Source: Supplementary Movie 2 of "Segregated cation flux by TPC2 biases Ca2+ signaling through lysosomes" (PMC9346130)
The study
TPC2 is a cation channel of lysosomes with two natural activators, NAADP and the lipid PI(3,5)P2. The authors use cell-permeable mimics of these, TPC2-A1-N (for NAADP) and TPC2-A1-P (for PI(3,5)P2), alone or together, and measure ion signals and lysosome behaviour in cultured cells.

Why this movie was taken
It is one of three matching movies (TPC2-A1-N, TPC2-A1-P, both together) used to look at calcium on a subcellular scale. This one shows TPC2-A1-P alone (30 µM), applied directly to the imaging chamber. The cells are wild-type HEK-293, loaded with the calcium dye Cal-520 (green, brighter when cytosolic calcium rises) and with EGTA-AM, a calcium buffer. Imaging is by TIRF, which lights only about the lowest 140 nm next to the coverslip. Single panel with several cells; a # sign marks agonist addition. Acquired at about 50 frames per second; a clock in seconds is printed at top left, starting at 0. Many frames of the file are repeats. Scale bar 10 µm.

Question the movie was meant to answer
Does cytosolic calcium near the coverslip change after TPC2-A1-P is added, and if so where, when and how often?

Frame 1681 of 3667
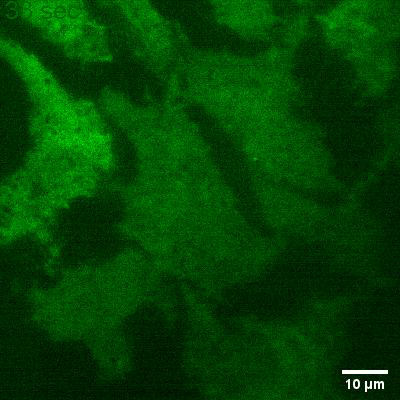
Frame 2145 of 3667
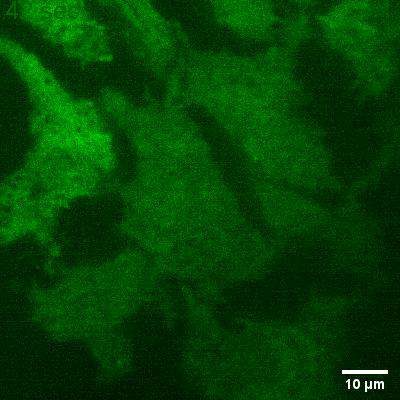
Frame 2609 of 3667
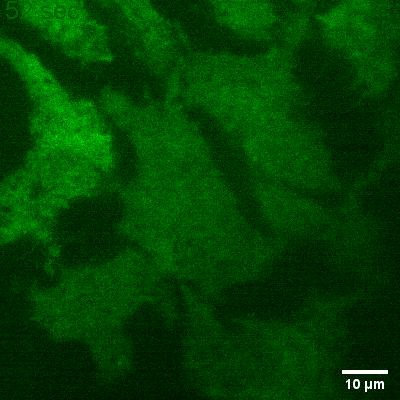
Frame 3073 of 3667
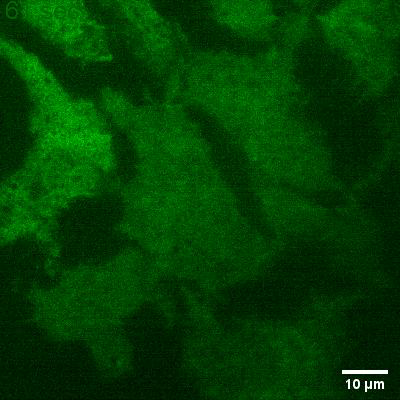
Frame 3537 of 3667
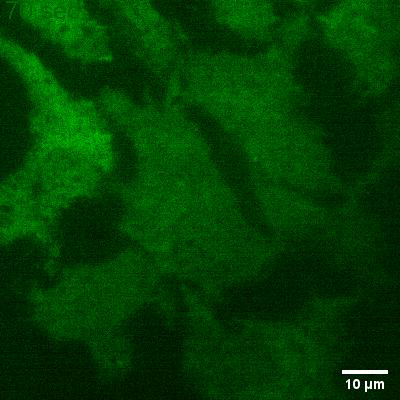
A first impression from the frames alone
A 4 s local calcium release that builds to its peak late and then shuts off. Seen in frames and notes: Cal-520 switches on at about 50.7 s, holds a plateau about half above baseline with dips near 51.5 and 52.7 s, surges to about twice baseline near 53.8 s, and is back close to baseline by about 54.6 s. The local brightening shows in frames 2618 and 2722 and is absent in 2513 and 2827. Established: an ordinary IP3-receptor puff rises fast and decays within tens of milliseconds. Inference: a late peak with abrupt ending is nearly the reverse of that shape. It suggests a few channels that stay open or reopen (a lysosomal trigger), then recruit a second set, such as ER IP3 receptors, until depletion or inhibition ends the release. The signal stays within a few micrometres, so recruitment would be local. It is a single event more than 40 s after TPC2-A1-P, so it may be spontaneous.

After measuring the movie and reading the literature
A calcium hotspot that stays on for seconds
About 40 seconds after a lysosome-channel drug was added, one spot at a cell's lower edge showed raised calcium for almost 4 seconds, far longer than the published tens of milliseconds, with on-off steps; which channel caused it is untested.

What cannot be shown comes first. No vehicle, TPC2-knockout, IP3-receptor-knockout or calcium-free film is available, so neither the channel nor the drug's role was tested. In this film it is one event at one site.

The hotspot itself is real. At the lower margin of the central cell Cal-520 switches on at 50.8 s, 40.7 s after the agonist mark, and goes out at 54.5 s. Nothing else in the film comes near it (z 22 against 8), the rest of the cell is flat and the image does not drift.

Its shape differs from the first description. An opening burst (dF/F0 0.65) closes completely for one sample, reopens to a lower plateau (0.45), surges within one sample (0.96) and falls in steps. The surge is not a puff played backwards. Nor is a late peak typical: among 10 events longer than 1.5 s in three films, only 2 peak late.

Plateau and surge have the same centre and spread, which favours more channels of one cluster over recruitment of a neighbouring set; two sets inside one optical spot remain possible. Simulated random trains of 40-200 ms pulses are far more variable than the plateau. But the measured steadiness weakens at smaller radius or if the dip at frame 2633 is kept, and fast small pulses were not simulated.

A clearer relative appears with TPC2-A1-N: a 0.4 s burst, 3.7 s of silence, then about 20 s of steady signal from the same point. In all, 3 of 54 candidate sites, one per film, look held on with closures; this count is by inspection because automatic scoring was confounded by bleaching and slow cell-wide rises.

The source paper circles both this site and the TPC2-A1-N one in Fig. 4d, so the places are known. Fig. 4e shows a narrow P spike, and Supplementary Fig. 4 gives tens of milliseconds. Seconds-long events are not described in what I read.

Which source? A seconds-long flow is hard to draw from one small lysosome (inference from textbook sizes). Edge-located Piezo1 flickers arise unstimulated with the same dye, and the bath contains calcium. TPC2-A1-P did not enhance caged-IP3 signals in the follow-up paper. I put influx at 40 percent, ER 30, TPC2 20.

Deciding test: 60 s films at 50 frames per second of wild-type, TPC2-knockout and IP3-receptor triple-knockout cells, each with vehicle or TPC2-A1-P, with and without bath calcium, counting events longer than 1 s. Loss without bath calcium means influx; loss only in TPC2 knockout means a sustained tuff.

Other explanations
Source, about: plasma-membrane influx (Piezo1-like flicker or a local leak) 40 percent; ER IP3 receptors alone or triggered by a lysosome 30 percent; TPC2 itself 20 percent; other 10 percent.
1) Influx. For: cell margin; bath has 1.26 mM Ca; Piezo1 flickers occur unstimulated in Cal-520 TIRF and are enriched at edges and corners, in other cell types. Against: their duration was not found in the passages read. Calcium-free test cannot be run here.
2) First reader's lysosome trigger plus second ER set. Predicts a shift or broadening at the surge; neither seen, but sources closer than the optical spot remain possible. PMC10931537: TPC2-A1-P does not enhance caged-IP3 responses, against it.
3) IP3 receptors alone. Caged IP3 was loaded. Against: HEK puffs about 30 ms, very long ones rarely seen.
4) Membrane contact, focus or dye artefact: under 5 percent; no drift, on and off in one sample, diffusion-like halo.
5) Random pile-up of brief tuffs: rejected for the amplitudes simulated. Trains do exist elsewhere, e.g. y100 x192 in the N film and y278 x232 in the N+P film.

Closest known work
Nearest: PMC9346130 (source, opened): same sites circled, kinetics given in tens of ms; left as new is the seconds-long held level with closures. PMC10931537 (opened, passages): same assay, tuffs persist without IP3 receptors, first 30 s only, kinetics not distinguishable; no sustained tuff in the passages read. PMC6127726 (opened, passages): HEK puffs about 30 ms, rare long events, sometimes stepwise closure; same stepwise end, about 100 times shorter. PMC9971896 (opened, passages): puff termination; no seconds-long event found. PMC6685976 (opened, passages): edge-enriched Piezo1 flickers, spontaneous; similar place and dye. PMC12446622 (opened, passages): TPC2-A1-N raises calcium without TPC2, so the agonist does not prove the channel. PMC3974850, PMC4337616: search abstracts only, plasma-membrane sparklets.

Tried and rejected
Drift or focus, repeated kept frames, whole-cell rise, source shift at the surge, random trains of brief pulses at two amplitudes, late peak as a rule. Apparent same-site flashes at frames 2458, 2521 and 2794 dropped: no spot on the site; 2794 is a separate spot about 5 um away. White-pixel search for # failed; found by residual at frame 505. An automatic flat-run count was discarded: in a check bleaching made it start at frame 1 for this very site, and in a check it also picks up slow whole-cell rises (e.g. y134 x116 in the N+P film) and slow baseline (y58 x318 in the N film), so the 3 of 54 count rests on inspection of the traces. In the N film about 2 percent of plateau site pixels are at 254-255, so its height may be slightly clipped, and nearby fluorescence rises from about 103 to 116 during it. Flicker durations not found.

